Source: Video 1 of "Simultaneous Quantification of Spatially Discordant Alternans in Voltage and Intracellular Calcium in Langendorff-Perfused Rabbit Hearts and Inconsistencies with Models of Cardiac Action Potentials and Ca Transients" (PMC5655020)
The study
The authors optically map membrane voltage and intracellular calcium together in isolated, perfused rabbit hearts paced at different rates, and compare the recordings with a computer model of rabbit ventricular cells.

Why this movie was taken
It shows two successive steady-state beats at each pacing rate. The anterior surface (parts of both ventricles) is viewed; blebbistatin suppresses motion. Voltage is reported by the dye JPW-6003, calcium by Rhod-2. Signals are normalized; no colour bar is shown, but blue is presumably low and red high. Rows, top to bottom: Vm odd beat, Vm even, Ca odd, Ca even. Columns, left to right: pacing cycle length, 350 to 140 ms. Many odd or even beats were averaged. The camera ran at 500 frames per second; the printed clock runs 1 to 350 ms, but how it applies to the shorter cycles is not stated. No scale bar.

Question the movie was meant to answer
How do voltage and calcium patterns over the heart surface compare between successive beats, and does this depend on pacing rate?

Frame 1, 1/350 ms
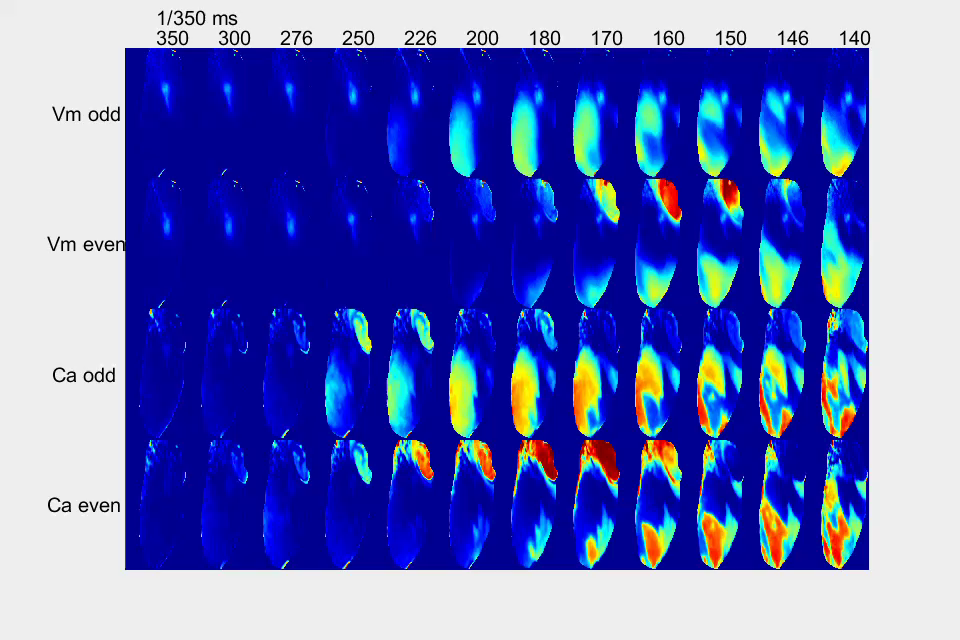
Each panel shows the front of a rabbit heart, whose ventricular myocytes are coupled by gap junctions so that one paced spot can excite the whole muscle. In each myocyte, depolarization opens L-type calcium channels, and the entering calcium triggers release from the sarcoplasmic reticulum; SERCA and sodium-calcium exchange then clear it while potassium currents repolarize the membrane. Calcium in turn shapes the action potential. Shortening the cycle tests whether both processes can recover before the next stimulus.

The beat is just starting: JPW-6003 reports a small depolarized focus toward the base, clear at the slower rates, which supports basal pacing. At 350 and 300 ms the remaining ventricle is repolarized and its calcium is low before both beats, so recovery is essentially complete. At 276 ms about a tenth of the free-wall calcium signal remains before the even beat, slightly more than before the odd one.

At shorter cycles the muscle carries over the previous beat, unequally. At 250 ms, about a quarter of the free-wall calcium signal remains before the odd beat but hardly any before the even one, while voltage is recovered; a voltage residue joins it faintly at 226 ms and strongly by 200 ms. This suggests alternans, with the preceding even beat lasting longer. From about 180 ms, the apical region also holds residue before the even beat, so regions probably alternate out of phase. The bright flap at the base is probably atrial appendage; it is already depolarized as the even beat starts at 160 and 150 ms, so some earlier excitation must have reached it.

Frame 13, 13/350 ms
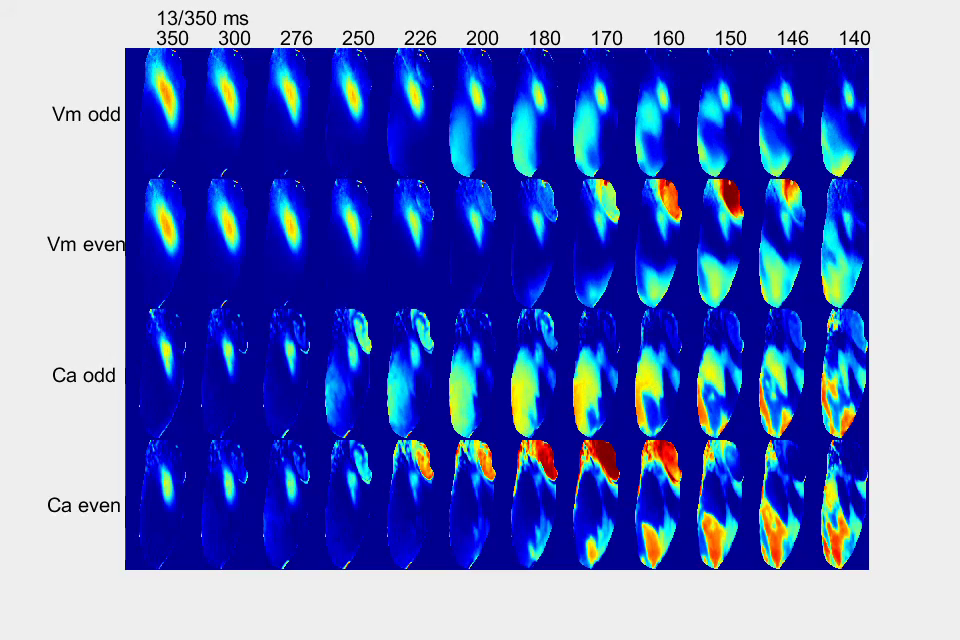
The paced focus is becoming a propagating wave: sodium current excites each myocyte, and gap junctions pass it on. JPW-6003 shows the depolarized patch stretching along one oblique axis, probably the local fibre direction, where conduction is usually fastest. The rise takes over 10 ms, slower than a single-cell upstroke, probably because the signal blends depth and averaged beats. Rhod-2 follows a few milliseconds later over a narrower core, as expected if depolarization triggers release.

From 350 to 276 ms, odd and even patches nearly match. At shorter cycles the patch is smaller and weaker at the same clock reading. Incomplete sodium-channel recovery could do this, but the patch shrinks smoothly even from 350 to 276 ms, where the muscle started almost fully recovered. A clock that divides every cycle into 350 steps fits better: 13 units would then be only about 5 ms at 140 ms pacing. By 250–200 ms the even patch is slightly slimmer than the odd, but the lag is about 1 ms, shorter than one camera frame, so it says little about alternation at the pacing site.

Ahead of the wave, residual voltage and calcium decay before odd beats at 200–160 ms. At 146 ms, the presumed atrial flap depolarizes on the even beat before this beat's ventricular wave could reach it, so it either fires independently or answers the preceding beat late.

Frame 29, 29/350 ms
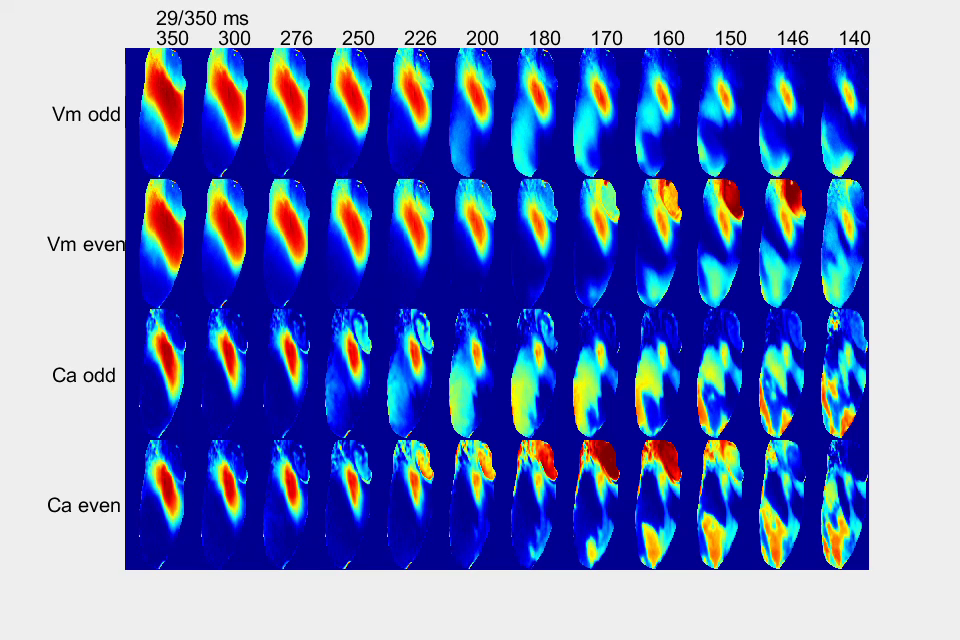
The depolarization wave is now spreading through the basal muscle. At 350 ms, JPW-6003 shows it crossing to the near edge of the heart while the apex still rests; at 150–140 ms it is a compact focus. This does not by itself mean slower conduction, because reach falls steadily across all rates and, on a clock scaled to each cycle, the 140 ms column is only about 12 ms into its beat. Rhod-2 rises strongly inside this territory, trailing as a narrower band.

At 226–200 ms, odd and even beats raise almost the same calcium at the pacing site, with voltage nearly equal too, although the free wall ahead of the wave holds very different residues. The pacing site therefore alternates little while the free wall remembers the previous beat. There, before the wave of the 200 ms odd beat, leftover voltage has fallen by about a third but calcium by less than a fifth, so clearance lags repolarization.

The presumed atrial flap shows the same coupling: on the even beat at 150 ms calcium climbs after voltage has peaked, and at 160 ms voltage falls while calcium stays high.

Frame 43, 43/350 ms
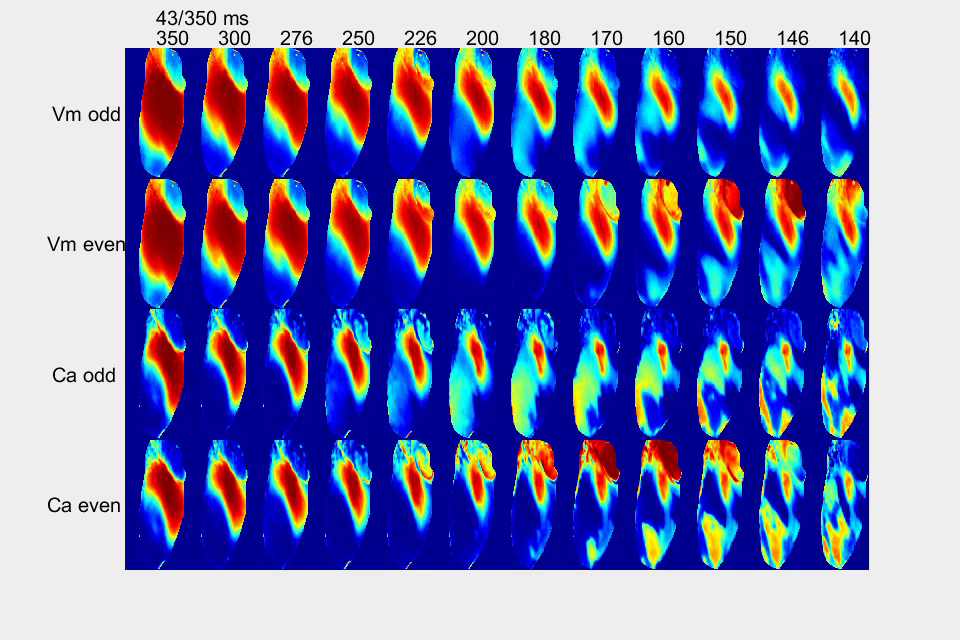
The wave now engages most of the ventricle at 350 ms: JPW-6003 shows broad depolarization with only the apical end near rest, while Rhod-2 calcium fills a narrower, delayed territory behind it. Odd and even beats still nearly match down to 276 ms.

At the pacing site, voltage and calcium are almost equal on the two beats at 200–180 ms. By 160–146 ms the even beat makes a slightly larger voltage signal there, close to 0.9 against 0.8 of maximum, yet its calcium is equal or a little lower. Voltage at this site is therefore not simply following its own calcium; current from coupled neighbours, or light scattered from the depolarized flap beside it, may contribute.

Reach still shrinks smoothly from 350 to 276 ms, where odd and even patterns match, again fitting a clock scaled to each cycle. The compact foci at fast rates are then mostly earlier moments rather than a sign of slowed conduction.

At 140 ms, the presumed atrial flap depolarizes on the even beat while its calcium stays low; at 150 ms its calcium climbs as voltage eases, repeating voltage-before-calcium coupling.

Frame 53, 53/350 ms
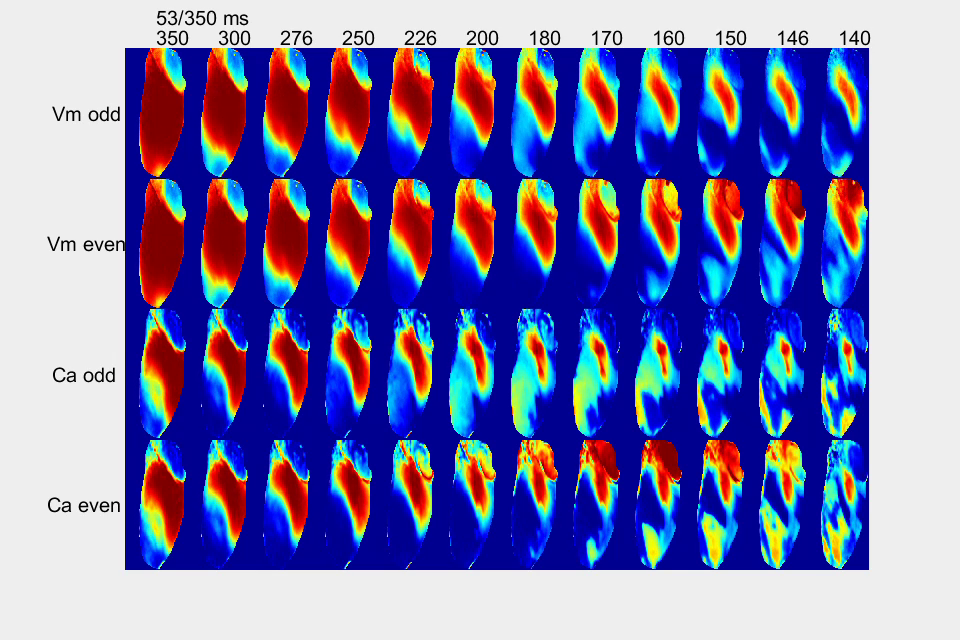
At 350 ms the ventricle completes its activation: JPW-6003 shows depolarization sweeping through the apex, leaving only the extreme tip late. The left-hand free wall, already depolarized earlier, now begins raising calcium as a broad patch beside the original band, on both beats. Release therefore follows the wave even far from the pacing site, probably through L-type current triggering ryanodine receptors, and odd and even beats remain matched.

The 300 ms map now resembles the 350 ms map about 8–10 clock units earlier, and each faster rate lags further. That strengthens the idea of a clock scaled to cycle length, though some slowing of conduction at the fastest rates remains possible.

At 150–140 ms, residual voltage at the apical tip before odd beats has fallen by roughly 40–60% since the beat began and calcium by about a third to under a half. Repolarization again runs ahead of calcium clearance, but only modestly. At 140 ms, the presumed atrial flap depolarizes strongly on the even beat with calcium still low; at 146 ms its calcium is now climbing.

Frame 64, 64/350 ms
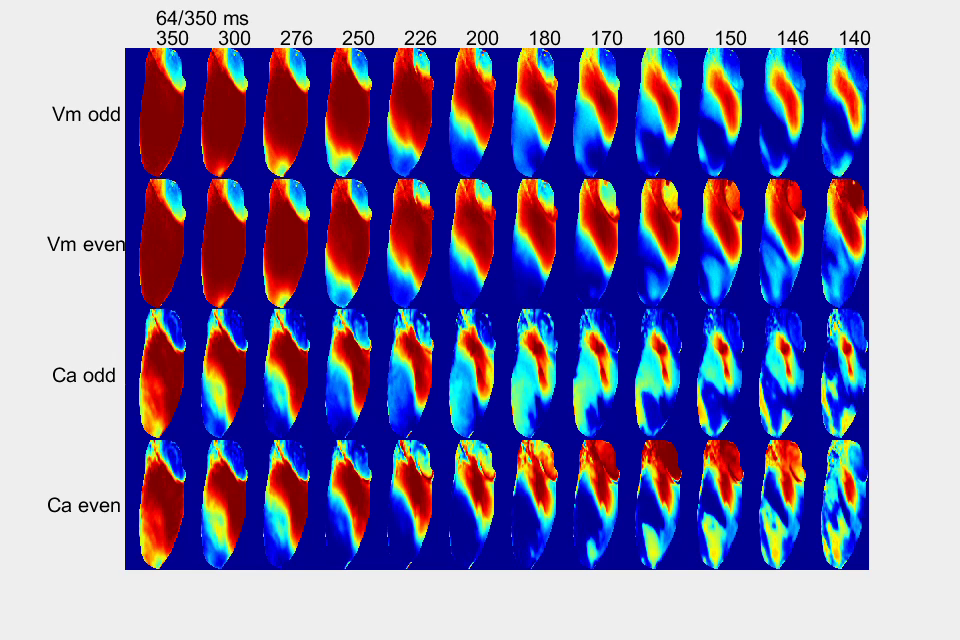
At 350 ms the whole ventricle is now at peak or plateau voltage, and calcium release is catching up. JPW-6003 is uniformly high while Rhod-2 climbs through the left-hand free wall and apex. The rise looks patchy, but it keeps the order of the voltage wave, free wall before apex, with half-rise about 13–17 ms after each region depolarized. Such a steady local delay fits release triggered by each myocyte's own action potential, plus the dye's response, rather than calcium spreading from neighbours. Odd and even beats still match.

At 300 and 276 ms voltage closes on the apex, and calcium in the 300 ms free wall starts the rise seen at 350 ms about ten units earlier, again fitting a clock scaled to cycle length.

At 250–226 ms the odd wave reaches farther toward the apex than the even one. The lag is only about 2 ms, one camera frame, so it may come from how successive beats were aligned as much as from a difference in sodium-channel recovery.

At 140 ms the presumed atrial flap, depolarized earlier on the even beat, now begins raising calcium, completing the voltage-before-calcium sequence. Residual apical calcium at 150–140 ms barely falls, as slow clearance would predict.

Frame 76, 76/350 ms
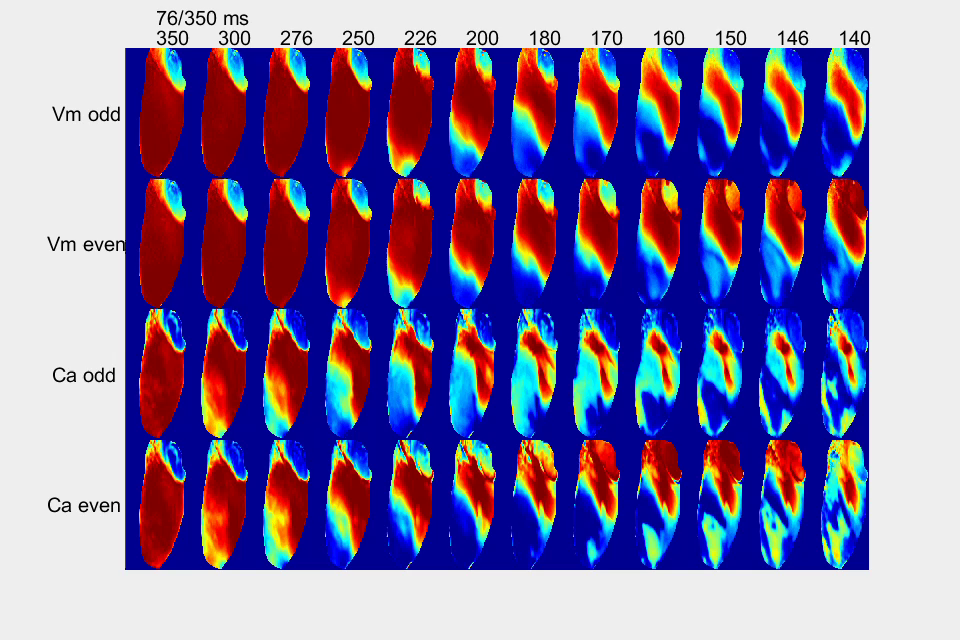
At 350 ms, the ventricle completes its calcium release. Rhod-2 is now high through the free wall and apex on both beats, after trailing voltage there by about 13–17 clock units, while JPW-6003 remains near its maximum. Inward L-type current is probably still balancing potassium current, holding the plateau. At 300 and 276 ms, voltage reaches the whole apex and the distal free wall begins the same patchy calcium rise.

If the clock is scaled, 76 units at 250 ms equals about 54 ms of real time. The wave there leaves only the apical tip late, as the 350 ms wave did at 53. Conduction therefore looks little slowed down to 250 ms.

At 226 ms, the odd wave nearly fills the apex while the even one leaves a wider unexcited zone. The even beat is still only about 2 ms behind, no more at the tip than in the free wall, so its wave is not slowing progressively along the path. The odd free wall is depolarized, but its calcium has barely risen above residue, so its release lags or is weak; later frames should decide. At 140 ms, the presumed atrial flap's even-beat calcium keeps climbing.

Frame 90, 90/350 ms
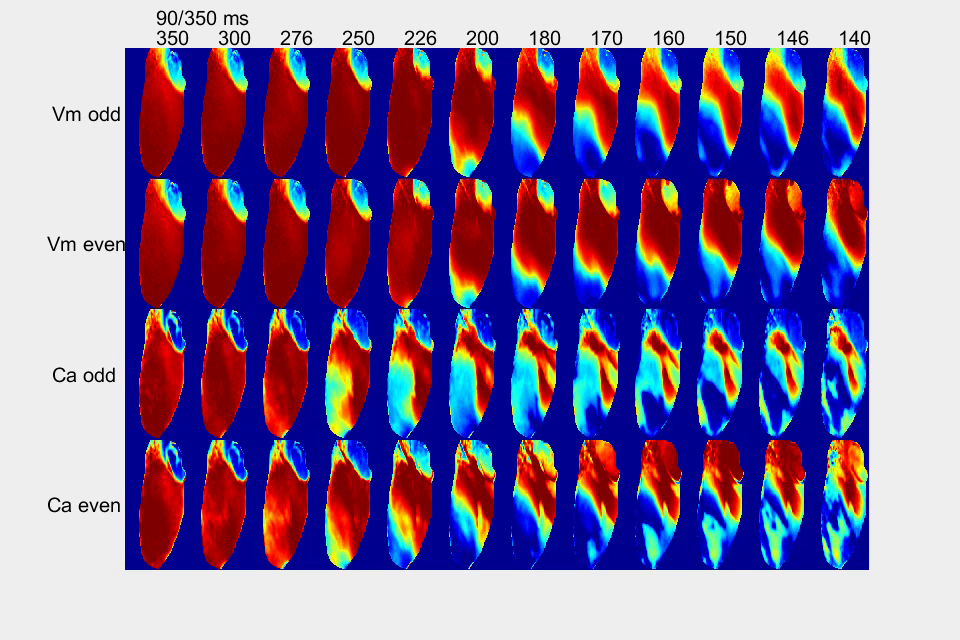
The ventricle now separates electrical activation from calcium release. At 250 ms, JPW-6003 reports the whole free wall and apex depolarized on both beats. Yet Rhod-2 climbs strongly there on the even beat, while on the odd beat much of the free wall stays at an intermediate level. At 226 ms the odd free wall has been depolarized longer but has hardly risen above its residue, whereas the even beat starts lower and overtakes it across much of that muscle. This strengthens the case for a larger even-beat release. After it, the next beat probably finds ryanodine receptors still refractory or the sarcoplasmic reticulum incompletely refilled; reduced L-type trigger current could contribute. The odd release may still be late, so peaks must decide.

At 300 ms calcium release is now nearly complete on both beats, matching 350 ms at clock 76, as a scaled clock predicts. At 276 ms even-beat calcium in the free wall is lower than odd, about 0.8 against 1.0, although its voltage arrived no later. At 226 ms even-beat voltage closes on the apex about 2 ms after the odd one. At 180–160 ms the order reverses: the even wave now covers more of the free wall than the odd, whose path still carries residual depolarization.

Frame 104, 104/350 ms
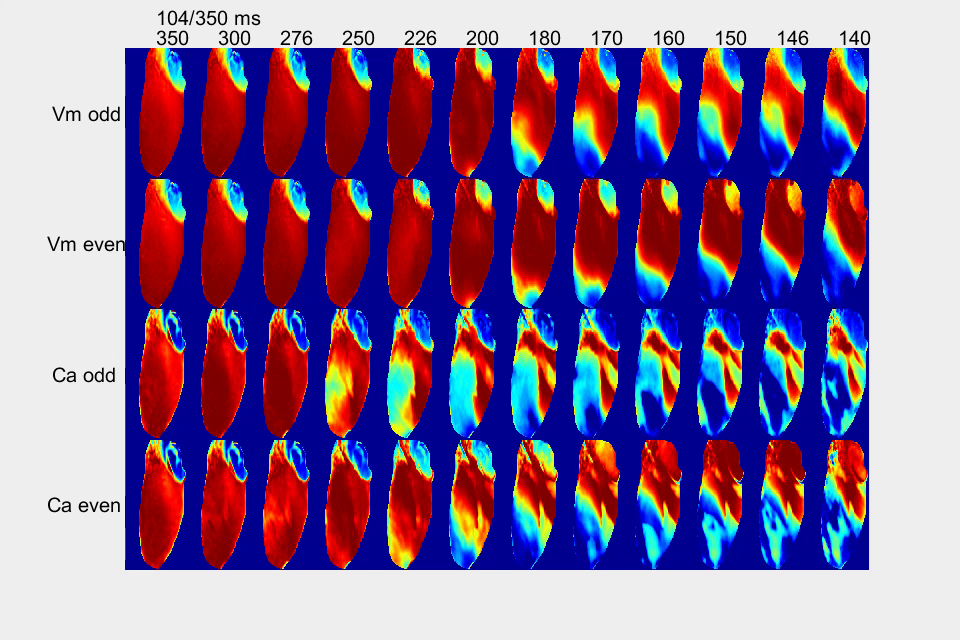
The free wall is now showing beat-to-beat calcium alternans. At 250 ms, Rhod-2 reports near-maximal calcium there on the even beat, but on the odd beat most of the free wall has levelled off at a little over half although fully depolarized. At 226 ms the split is sharper, and at 200 ms the odd free wall stays below its starting residue while even-beat calcium climbs. Delay alone now explains the 250 ms odd beat poorly: its release is probably smaller, limited by refractory ryanodine receptors or an underfilled store. At 276 ms the difference is small and reversed, with the even beat about 13% lower.

JPW-6003 shows the 200 ms ventricle depolarized except the apical tip. If the clock is scaled, this is about 59 ms, so conduction is still only modestly slowed.

Conduction now alternates as well. At 180 ms the odd wave has crossed the mid free wall about 9 ms after the even one, and at 170–160 ms it is further behind, depolarizing the wall only partially behind a diffuse front while the even front is steeper. The odd beat follows the long, large-calcium even beat, so sodium channels there have probably recovered less. At 140 ms, the presumed atrial flap repolarizes as its calcium rises.

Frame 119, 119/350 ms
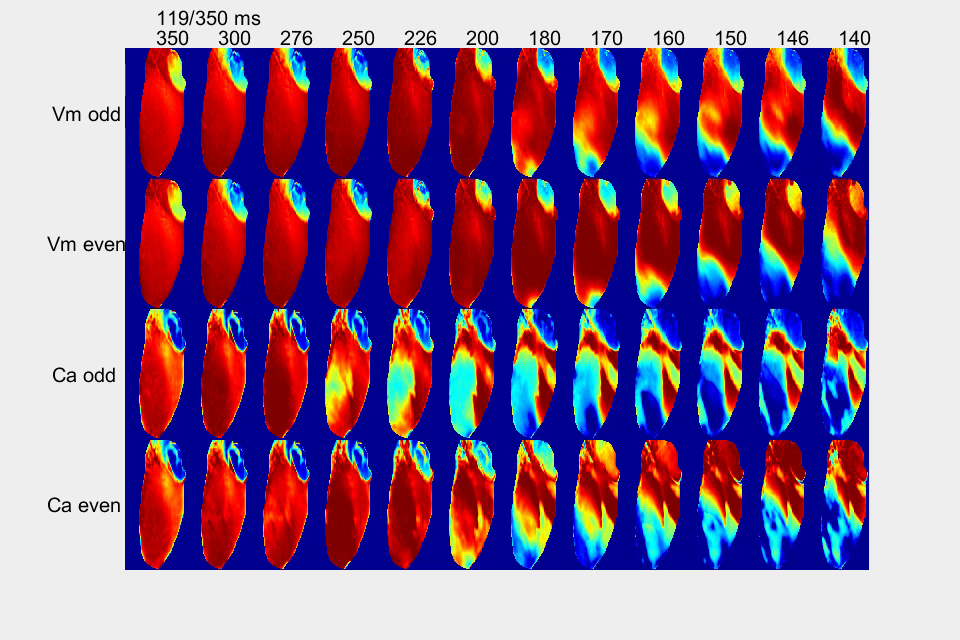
The ventricle's calcium alternans is now sharper and has extended to faster rates. At 226 ms, Rhod-2 is near maximal through most of the free wall on the even beat, and at 200 ms even-beat release spreads toward the apex. The odd free wall stays flat at about 0.4 of maximum at 226–200 ms and just under 0.6 at 250 ms, despite full depolarization. Failed conduction therefore cannot explain the small release up to 200 ms; limited store release or weak L-type trigger remains likely.

At 350 ms, calcium near the pacing site has already fallen by about 30% on both beats, while JPW-6003 there has sagged only about half as much and the free wall is still near its peak. SERCA probably already outpaces release where the beat began. At 170–146 ms the odd free wall keeps depolarizing slowly and unevenly, probably a depressed upstroke; at 170–160 ms its middle reaches half-rise about 14–15 ms behind the even beat.

The presumed atrial flap depolarizes on both 350 ms beats, about 118–120 ms after the stimulus, but strongly only around even beats at 150–140 ms. This suggests it is time-locked to pacing, possibly through retrograde conduction that falls to 2:1.

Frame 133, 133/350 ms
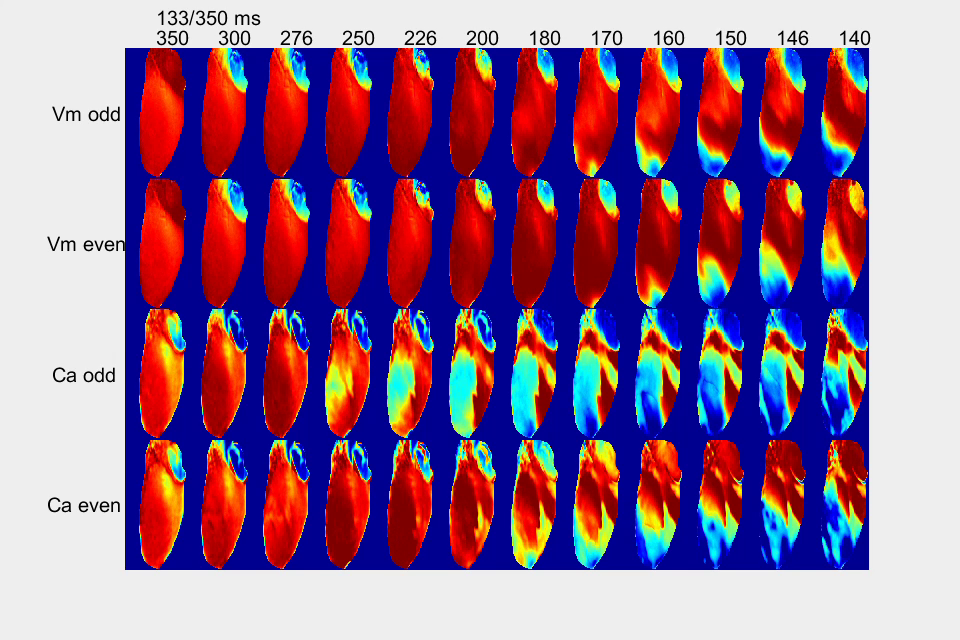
The ventricle's calcium alternans now extends to 180 ms. At 200 ms, Rhod-2 becomes near maximal through most of the free wall and apex on the even beat, and at 180 ms even-beat release spreads apically. The odd free wall holds an intermediate, almost flat level at both rates, although JPW-6003 now shows even the 180 ms apex depolarized. Excitation therefore arrives without a comparable release, again pointing to the store, its release channels or a weak trigger.

At 170 ms the odd wave leaves only the apical tip late. If the clock is scaled, that is about 65 ms, against 53 ms at 350 ms. The slowing is mainly an odd-beat effect, because the even wave reached the tip about 6 ms earlier. At 160–146 ms the weakly depolarized odd patch fills in, suggesting a slow upstroke rather than block. At 150–146 ms the roles reverse lower down: the even wave trails the odd one toward the apex by 6–7 ms in the lower wall, where residue precedes the even beat.

At 350 ms the presumed atrial flap fully depolarizes on both beats and its calcium starts rising about 10 ms later, supporting time-locking to pacing. Ventricular calcium keeps falling toward the base, well ahead of voltage.

